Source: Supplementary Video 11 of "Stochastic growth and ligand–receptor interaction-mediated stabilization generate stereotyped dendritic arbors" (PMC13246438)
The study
The authors film the branched dendrites of the sensory neuron PVD in live, levamisole-anaesthetised C. elegans, and test what the dendrite receptor DMA-1 and its extracellular ligands, including SAX-7 and MNR-1, do in branch growth, retraction and stability.

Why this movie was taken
These ligands are normally widespread, so in sax-7(null) animals the authors put SAX-7 and MNR-1 back only in mechanosensory neurons, including PLM (Pmec-17::sax-7s::YFP; Pmec-17::mnr-1). Magenta is PVD (membrane mCherry, ser2prom3::myr-mCherry); green is SAX-7s::YFP, marking the PLM axon. Secondary dendrites grow from the PVD primary dendrite. Single panel; anterior is left, ventral down. Spinning-disk confocal maximum projections, one every 90 s; printed clock (min:s) 00:00 to 67:30. Scale bar 5 µm. Animals were L3 or L4; the exact stage is not stated.

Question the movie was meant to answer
How do the tips of PVD dendrites behave over about an hour, and does behaviour differ between dendrites that do and do not touch the SAX-7-bearing axon?

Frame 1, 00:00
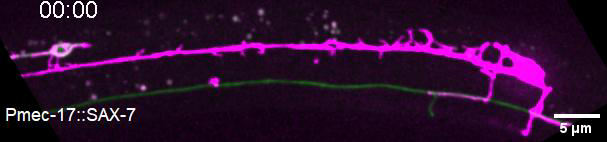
PVD is a sensory neuron that normally covers the body wall with menorah-shaped dendrites. In earlier work, its receptor DMA-1 reads a complex of SAX-7 and MNR-1 on the epidermis plus muscle-derived LECT-2, and signals to actin to support branching. Here the skin lacks SAX-7, and touch neurons carry SAX-7 and MNR-1 instead, so the PLM axon offers PVD a narrow track. The movie can therefore compare, within one cell, tips that touch ligand with tips that do not.

At the start, the PVD soma lies posteriorly and sends its primary dendrite anteriorly, roughly parallel to the SAX-7s::YFP-marked PLM axon. Most of the primary bears only short stubs, mainly not reaching PLM, and no menorahs are visible. Near the soma, one branch has dropped to the axon and turned anteriorly along it, its tip just past a small ventral PLM branch. A second process leaves the posterior soma, meets PLM and follows it posteriorly, while a limb continues ventrally past it; that limb may be PVD's own axon. Far anteriorly, thin strands already join the primary to a second SAX-7s::YFP-positive soma, probably another touch neuron, whose outline also carries mCherry. Contact with ligand-bearing cells thus already coincides with longer or linked branches, but one frame cannot tell whether ligand speeds extension, prevents retraction or both. An mCherry-positive spot farther anterior on PLM has no visible connection to PVD.

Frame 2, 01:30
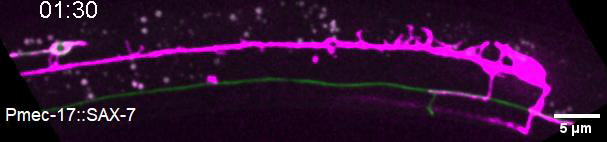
PVD's short, unattached branches are already turning over, while its branch on PLM holds its ground. Within 90 s, several ventral stubs on the middle of the primary dendrite shorten or disappear, and dorsal stubs appear or lengthen, one well anterior and others nearer the soma. The branch running anteriorly along the SAX-7s::YFP axon still ends next to the small ventral PLM branch, with no clear gain or loss. Stub tips are probably probing with actin-driven extension and then withdrawing for lack of DMA-1 ligand, but a small focus change could hide or reveal some of them, so this is only a first hint.

Such a change does seem to have occurred: the limb passing ventral to PLM now shows a faint, blurred process running anteriorly for more than 10 µm, far too much to have grown in 90 s. Its ventral turn and anterior course strengthen the reading that it is PVD's axon, which normally enters the ventral nerve cord.

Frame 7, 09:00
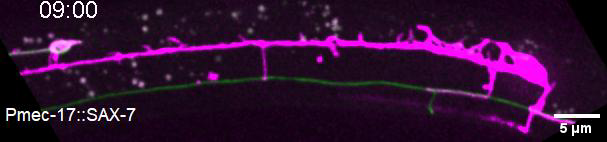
PVD has sent a new ventral branch across to PLM. From a stub of about half a micrometre on the middle of the primary dendrite at 04:30, it is about 1.5 µm long at 06:00 and reaches the SAX-7s::YFP axon by 07:30, gaining roughly 3 µm in 3 min, with the second interval the faster (about 1.4 µm/min). This fast growth came before any visible contact, so axon-bound SAX-7 is not needed to start or drive a branch outward. In other work, DMA-1 that cannot bind its ligands still drives disordered outgrowth through actin regulators (PMC12680191), so that ligand-free mode is a likely engine here, although a diffusible cue cannot be excluded.

At 09:00 the tip is still on PLM and has neither crossed it nor clearly turned along it. That pause could reflect DMA-1 engaging SAX-7/MNR-1, but one interval of holding is too little to show stabilisation.

Dorsal stubs off the axon keep remodelling: one just anterior to the new branch lasts several minutes, then is lost by 09:00. The older PLM-aligned branch keeps its tip position, while its stem shows a small new bud just short of the axon.

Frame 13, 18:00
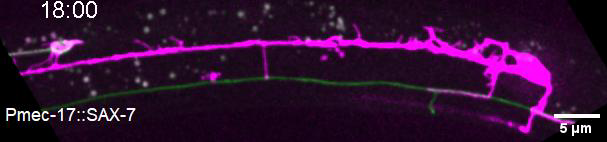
PVD's new ventral branch is holding on the SAX-7s::YFP axon while its unattached tips keep growing and shrinking. Since reaching PLM at 07:30 it has stayed attached for more than 10 min. Its foot spreads along the axon, slightly posteriorly at 10:30 and then anteriorly, to roughly 1.5 µm at 12:00-13:30, but it is back to a point by 16:30. Its fast outgrowth therefore stopped once it met PLM, which fits DMA-1 engaging SAX-7/MNR-1 to suppress retraction of the branch, while elongation along the track has so far been brief and reversible.

Away from PLM, an anterior dorsal stub puts out a thin arm a couple of micrometres long by 10:30, sits beside a second arm by 13:30, and is short again by 18:00. Another dorsal stub nearer the soma lengthens and persists, so lack of axon contact does not mean immediate loss. On the older PLM-aligned branch, the bud seen at 09:00 disappears and others form higher on the stem, but its tip stays put. Stability thus seems local to the ligand-contacting tip, with actin-driven protrusion probably continuing elsewhere in the same branch.

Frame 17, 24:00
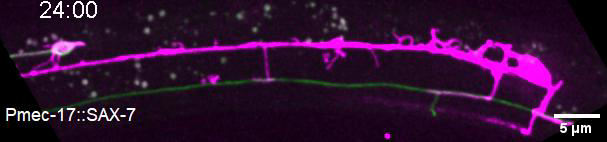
PVD's new ventral branch has begun to spread along PLM again, about 13 min after first touching it. Its foot widens from 21:00, first slightly posteriorly, then anteriorly, and by 24:00 membrane mCherry overlaps SAX-7s::YFP for about 2.5 µm in total, mostly anterior to the stem, making a lopsided T. So contact can be followed by growth along the track, slower than the earlier crossing. Spreading both ways suggests the axon acts as a permissive, adhesive surface for DMA-1 rather than a directional signal, though the earlier spread here did not last.

Off the axon, PVD keeps turning over its tips. The two anterior dorsal stubs and a mid-primary dorsal one collapse by about 22:30. Posterior to the attached branch, one thin ventral branch appears by 22:30 and persists, and another about 2 µm long appears between 22:30 and 24:00, neither touching PLM, while a spike grows from the posterior limb near the soma. The older PLM-aligned branch loses the buds on its stem yet keeps its tip, supporting local stabilisation at ligand contact.

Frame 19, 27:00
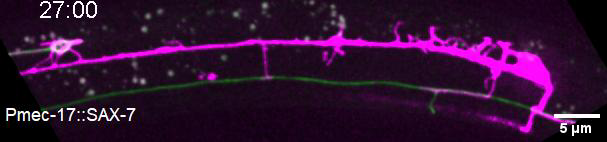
PVD keeps withdrawing unattached tips, while its older branch on PLM stays in place. The roughly 2 µm ventral branch that had appeared by 24:00 is a nub at 25:30 and gone by 27:00, and the spike near the soma collapses too. Dorsal tips keep probing: one spike peaks at 25:30 then shortens, while another extends about 2 µm by 27:00.

The older branch's tip remains about 1 µm past PLM's small ventral branch, shifting by no more than a few tenths of a micrometre, while its stem sprouts a twig off the axon. The newer branch stays attached, but its T-shaped foot narrows, mainly anteriorly, from about 2.5 to 1.3 µm. Ligand contact therefore permits partial retreat along the axon without detachment, probably because DMA-1 adhesion limits withdrawal.

Far anteriorly, a new strand joins the primary to the SAX-7s::YFP-positive soma by 25:30 and persists, posterior to the strands already linking them.

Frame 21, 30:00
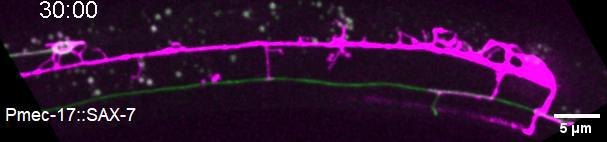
PVD is sending another ventral branch from its anterior primary dendrite while withdrawing a side twig from its stabilised branch near the soma. The new branch is about 1.5 µm long at 28:30 and nearly 3 µm by 30:00, with its tip bending anteriorly about 1.4 µm short of PLM. Its speed, close to 1 µm/min, resembles the earlier crossing, again without visible axon contact, supporting outgrowth that does not require contact with SAX-7.

On the older PLM-aligned branch, the stem twig shrinks to a nub and is gone by 30:00, yet the tip holds. The newer attached branch keeps its short foot on PLM while a twig of about 1.5 µm sprouts near its base. Attachment thus seems to protect the contacting tip without silencing the shaft.

Dorsally, the tall spike shortens as others form. Far anteriorly, the strand that reached the SAX-7s::YFP-positive soma at 25:30 gains a second limb to that cell's posterior process, while a free spike nearby curls toward it without visibly reaching it. Contact there could be stabilised by the same ligand, though overlap in projection could mimic contact.

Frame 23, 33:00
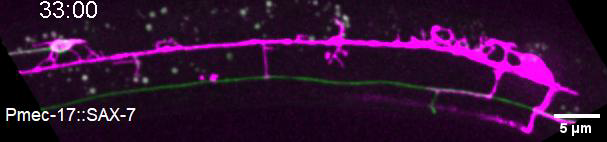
PVD keeps exploring from several places while both branches anterior to the soma hold on PLM. The anterior ventral branch has not carried its fast outgrowth through to contact: its tip stalls about 1.5 µm short of the SAX-7s::YFP axon, and the branch instead sends an anterior side arm from near its base, reaching roughly 2.4 µm by 33:00. Growth toward PLM therefore does not guarantee capture, which argues against strong long-range attraction and fits DMA-1 needing near-direct contact with its ligand.

The attached mid-primary branch keeps its foot on PLM as the twig near its base shrinks from about 1.7 µm to a nub, and the older PLM-aligned tip neither advances nor retreats. Off the axon, a forked ventral branch loses its anterior arm while a posterior one lengthens, a dorsal spike collapses, and a new posterior spike near the soma exceeds 2 µm.

At the SAX-7s::YFP-positive soma, the second limb is lost at 31:30, but by 33:00 the neighbouring free spike has lengthened and appears to join that cell's posterior process. The original strands also stay, so links there are replaced rather than simply dissolved.

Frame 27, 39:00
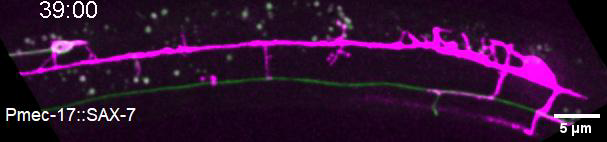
PVD keeps rebuilding its unattached dendrites while both branches on PLM hold. The anterior ventral branch, stalled short of SAX-7s::YFP, withdraws its side arm, clearly shorter by 34:30-36:00 and gone by 37:30. Its main shaft slips back by about 0.4 µm but stays, still without visible contact, so a branch lacking ligand can persist for minutes; contact may make retention more reliable rather than being strictly required.

The mid-primary branch keeps its narrow foot on PLM, now about half an hour after arriving, and loses the nub near its base. On the older branch, stem buds appear at 36:00 and are gone by 39:00 without its tip leaving the axon. This again suggests that DMA-1 engagement restrains retraction locally, while actin probably keeps driving protrusion along the stem.

Dorsally near the soma, a loop opens as its posterior limb withdraws, beside a spike that reaches about 2 µm and persists. New arms form just anterior to it, and an arch farther anterior collapses before a fresh spike rises nearby. At the SAX-7s::YFP-positive soma, the strand that arrived at 25:30 is lost by 37:30, so apparent contact with a ligand-bearing cell does not protect every link.

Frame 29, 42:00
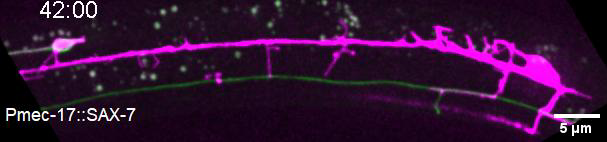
PVD is launching another branch toward PLM while an older unattached one slowly gives way. The forked ventral branch posterior to the mid-primary attachment straightens its anterior arm by 40:30, gaining over 1 µm in 90 s, then nearly stops about 0.6 µm short of the SAX-7s::YFP axon. Again the push comes before any visible contact, so it is probably exploratory actin-driven growth, and capture is still undecided.

The anterior ventral branch, long stalled short of PLM, dims and slips back by about 0.4 µm as a new neighbour emerges posterior to it and hooks ventrally. Its persistence is therefore provisional, which fits a lack of ligand engagement, although focus may add to the dimming. The dorsal spike between it and the mid-primary branch also shortens by 40:30.

Both of these PLM-attached tips stay put, the mid-primary one now for over 34 min, although that branch sprouts a posterior twig near its base. At the SAX-7s::YFP-positive soma, the strand that joined its posterior process at 33:00 is lost by 42:00 while the anterior ones persist, so links there have unequal fates.

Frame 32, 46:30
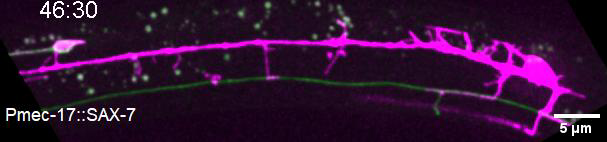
PVD's mid-primary branch is spreading along PLM again while tips off the axon keep turning over. Its narrow foot holds through 43:30, then widens posteriorly, so membrane mCherry overlaps SAX-7s::YFP for roughly 1.5 µm by 46:30, about 39 min after contact. After the earlier partial retreat, this supports an adhesive contact that restrains detachment yet allows intermittent growth. The twig near that branch's base shortens meanwhile.

The forked branch's anterior arm remains stalled just short of PLM, and its posterior arm retracts. Farther anteriorly, a new ventral branch grows from a nub at 45:00 to about 2 µm at 46:30, while one neighbour shortens and another regrows. The older PLM-aligned branch keeps its tip and sends an off-axon twig from its stem.

Dorsally near the soma, a spike's posterior arm meets its neighbour by 45:00, closing a loop. PVD sister dendrites normally repel on contact; here the link persists at least 90 s, though projection could mimic touching.

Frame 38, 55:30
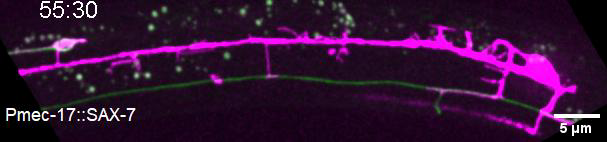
PVD now withdraws a branch that came close to PLM without attaching, while its contacting branches stay. The forked ventral branch's anterior arm, stalled just short of SAX-7s::YFP since about 40:30, shortens in steps from 49:30 and leaves a short bent twig near the primary by 55:30. Its outgrowth resembled that of the captured mid-primary branch, which holds its foot on PLM about 48 min after arrival. This contrast is consistent with DMA-1 contact helping to decide whether a tip is kept, although one pair of branches is not proof.

The older branch's distal tip also stays, and its corner on PLM extends a spur of roughly 0.6 µm posteriorly at 51:00-52:30, withdrawn by 54:00. Even ligand-supported growth can therefore be reversed without losing attachment. At the SAX-7s::YFP-positive soma, the anterior oblique strand goes by 48:00, leaving one link to the primary.

Off the axon, the anterior ventral branch grows an anterior side arm of nearly 3 µm, a dorsal twig elongates above the mid-primary, and thin processes appear alongside the primary itself from 49:30. The dorsal loop near the soma opens at 49:30, touches again at 51:00 and is clearly open by 52:30, so that sister contact, if real, was temporary.

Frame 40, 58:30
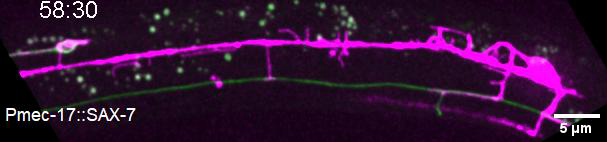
PVD's free tips continue to grow and withdraw within minutes, while its PLM contacts hold. The mid-primary branch keeps its small foot on SAX-7s::YFP, 51 min after arriving, and the older branch's distal tip stays put. Yet two off-axon twigs on that branch's stem shrink, the lower from about 2 to 1 µm and the upper to a nub. Nearby tips of one branch thus meet different fates, again pointing to local restraint of retraction by DMA-1 engagement.

Dorsally near the soma, a spike's posterior arm holds at 57:00, then gains a little over 1 µm by 58:30 and appears to touch its neighbour, closing a loop again. This rapid growth happens away from PLM, probably driven by actin; whether the sisters then repel is not yet visible.

Farther anteriorly, a new dorsal spike rises, a brief fork on the twig beside it disappears, and a short ventral twig is lost. The anterior ventral branch dims, its arm hooking ventrally, but focus may contribute. The bent twig of the formerly forked ventral branch, by contrast, lengthens to about 2 µm without nearing PLM.

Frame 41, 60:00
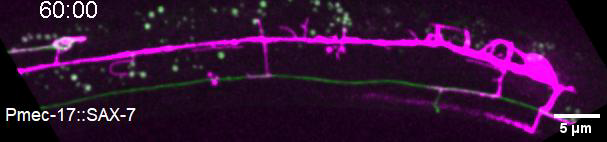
PVD's mid-primary branch is again growing along PLM, this time anteriorly. Over 90 s its foot on SAX-7s::YFP goes from a little over 1 to about 2.6 µm, nearly 53 min after arrival. That is close to 1 µm/min, so growth on the axon can match the off-axon crossing speed and outpace the spread seen at 24:00. Since the earlier spreads partly reversed, DMA-1 engagement probably anchors the foot while actin drives intermittent bursts along the track.

Off the axon, the same burst-like growth appears without ligand contact: a dorsal spike of roughly 2 µm rises opposite this branch, and the arm of the anterior ventral branch adds nearly 2 µm as it hooks back posteriorly, still short of PLM. Meanwhile the formerly forked ventral branch's thin twig shortens slightly, and the lower stem twig on the older branch is nearly gone although its tip on PLM stays put.

The anterior ventral branch is clearer again, so its dimming was probably focus. The dorsal loop near the soma stays closed, showing no sister repulsion yet.

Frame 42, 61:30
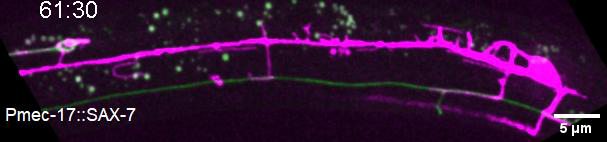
PVD's dorsal sister contact near the soma is only just coming apart while its contacts on PLM hold. The spike's posterior arm, which had closed a loop with its neighbour by 58:30, now ends a few tenths of a micrometre short of it, as an anterior arm lengthens from the same spike. The loop lasted at least 90 s, so its opening could be the start of the self-avoidance known between PVD sisters, which retract after contact (PMC6605669). Ordinary retraction of a dendrite lacking ligand would look the same.

The mid-primary branch keeps its newly widened foot of roughly 2.6 µm on SAX-7s::YFP, so this spread survives another interval. In contrast, the dorsal spike opposite it and the taller twig just posterior both shorten, and the thin twig left by the forked ventral branch is gone, again pairing retention with DMA-1 ligand contact. The older branch's tip also holds.

Contact-free growth continues, with the posterior spike at the soma gaining roughly 1 µm. Thin processes now run beside the primary at several places, one of them reaching nearly to the mid-primary branch; like those present since about 50 min, they are probably fine sister dendrites lying along the primary.

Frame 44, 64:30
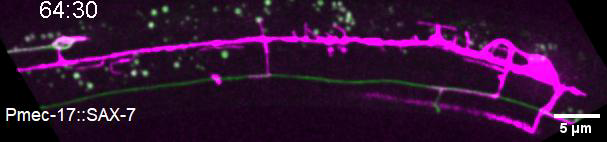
PVD keeps extending and withdrawing free tips while its contacts with PLM stay put. The mid-primary branch still spreads over roughly 2.5 µm of SAX-7s::YFP, so its latest gain has now lasted about 4.5 min, and the older branch's distal tip neither advances nor retreats. On that branch's stem, a twig rises by 63:00 and withdraws by 64:30, another sign that protection by ligand contact is local to the tip.

Away from PLM, an anterior ventral twig appears by 63:00 and reaches nearly 3 µm, running beside the primary, as the neighbouring hooked arm loses more than 1 µm. A dorsal stub over the mid-primary curves out to about 2 µm, while the posterior soma spike gains roughly 1 µm and loses it. Fast, probably actin-driven protrusion thus continues without axon contact, but these gains are easily reversed.

The thin processes beside the primary persist. Near the soma, the dorsal arm that had touched its sister draws back in small steps, leaving a gap of nearly 1 µm by 64:30, which fits slow separation of sister dendrites as well as ordinary retraction.

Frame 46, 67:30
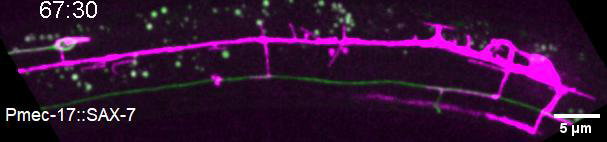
PVD ends the hour still sending out new tips while its contacts on PLM hold. At the site of the formerly forked ventral branch, a thin process nearly 3 µm long appears between 66:00 and 67:30, about 1.9 µm/min, and ends nearly 2 µm short of SAX-7s::YFP. It emerges between two rounded mCherry-positive bodies that flanked this site before the fork formed, so they are not remnants of that branch. Losing a branch does not exhaust this site, and outgrowth again precedes visible contact, probably driven by actin.

Dorsally above it, a curved stub collapses to a nub by 66:00 and regrows straight. Another twig, nearer the mid-primary branch, lengthens to nearly 3 µm, then loses about 1 µm. The posterior soma spike gains roughly 1 µm.

The mid-primary branch keeps its roughly 2.4 µm foot on PLM an hour after arriving, and the older branch's tip, the posterior process along PLM and the link to the other SAX-7s::YFP-positive soma stay too. The movie thus best fits DMA-1 engagement restraining local retraction rather than starting growth, though a handful of contacts in one cell is thin support.

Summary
PVD continually sends out fine dendrites and withdraws many of them. In these sax-7(null) animals, SAX-7 and MNR-1 are restored in touch neurons, so PLM is a narrow track for PVD's receptor DMA-1. Two processes near the soma already follow PLM at 00:00, one anteriorly and one posteriorly, and both stay. The anterior one's tip moves by no more than about 1 µm along the axon in the whole movie, while twigs on its stem come and go. Another branch leaves the mid-primary dendrite and reaches PLM by 07:30 at about 1 µm/min. It remains attached until 67:30, while its foot spreads at 12:00-13:30, 24:00, 46:30 and 60:00, the first two spreads largely reversing.

Free tips behave differently. Two ventral branches stall about 1.5 and 0.6 µm short of PLM; one slips back slowly and persists in remodelled form, the other withdraws to a bent twig by 55:30 and is gone by 61:30. New outgrowth continues until 67:30. Outgrowth probably uses the ligand-free mode of DMA-1 and actin described elsewhere (PMC12680191), while ligand-bound DMA-1 probably restrains retraction at contacts.

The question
The movie answers it partly. Free tips grow, pause and retract within minutes, at up to about 1–2 µm/min. Contacts on the PLM axon are retained: the mid-primary one for 60 min after arrival, the two near the soma from 00:00 to 67:30. Growth begins before visible contact, so contact is linked mainly to retention, with occasional reversible growth along the axon.

Contact is not an absolute divide. A free spike behind the soma persists from 31:30 to the end while changing length, and some strands reaching a second SAX-7-positive soma are lost. In the study's sax-7(null) movies without ligand on the axon, a few free branches also keep their tips nearly in place for about 90 min, so an hour of retention alone does not prove ligand action. With few contacts in one cell, the movie cannot establish cause; rates of tip loss on and off the axon across animals would be needed.

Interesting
An mCherry-positive body stays on or beside PLM from 00:00 to 67:30 without visible connection to PVD, changing shape and budding smaller bodies. It could be a dendrite fragment adhering to SAX-7, but a similar detached body sits away from PLM near the primary, so debris or another cell is possible; confidence is low. Filming earlier, with a second PVD marker and a ligand-free PLM, would test this.

PVD regrows from previously used sites: at 67:30 a process rises where the forked branch had withdrawn, and a dorsal spike stands opposite the attached branch. Local actin regulators or microtubule entry may mark these sites. Reuse is fairly clear, its cause unknown; imaging actin and EBP-2 while mapping birth sites against chance would help.

At the second SAX-7-positive soma, probably another touch neuron, one link to the PVD primary is present in every frame, while posterior strands last about 10.5 min (25:30-36:00) and 7.5 min (33:00-40:30) and an oblique anterior one is lost by 48:00. mCherry outlines this soma and extends beyond it, so PVD may wrap it. Perhaps the surviving link is the adhesive one; confidence is low because projection can mimic contact. Super-resolution stacks with tagged DMA-1, and ablating that soma, could test this.

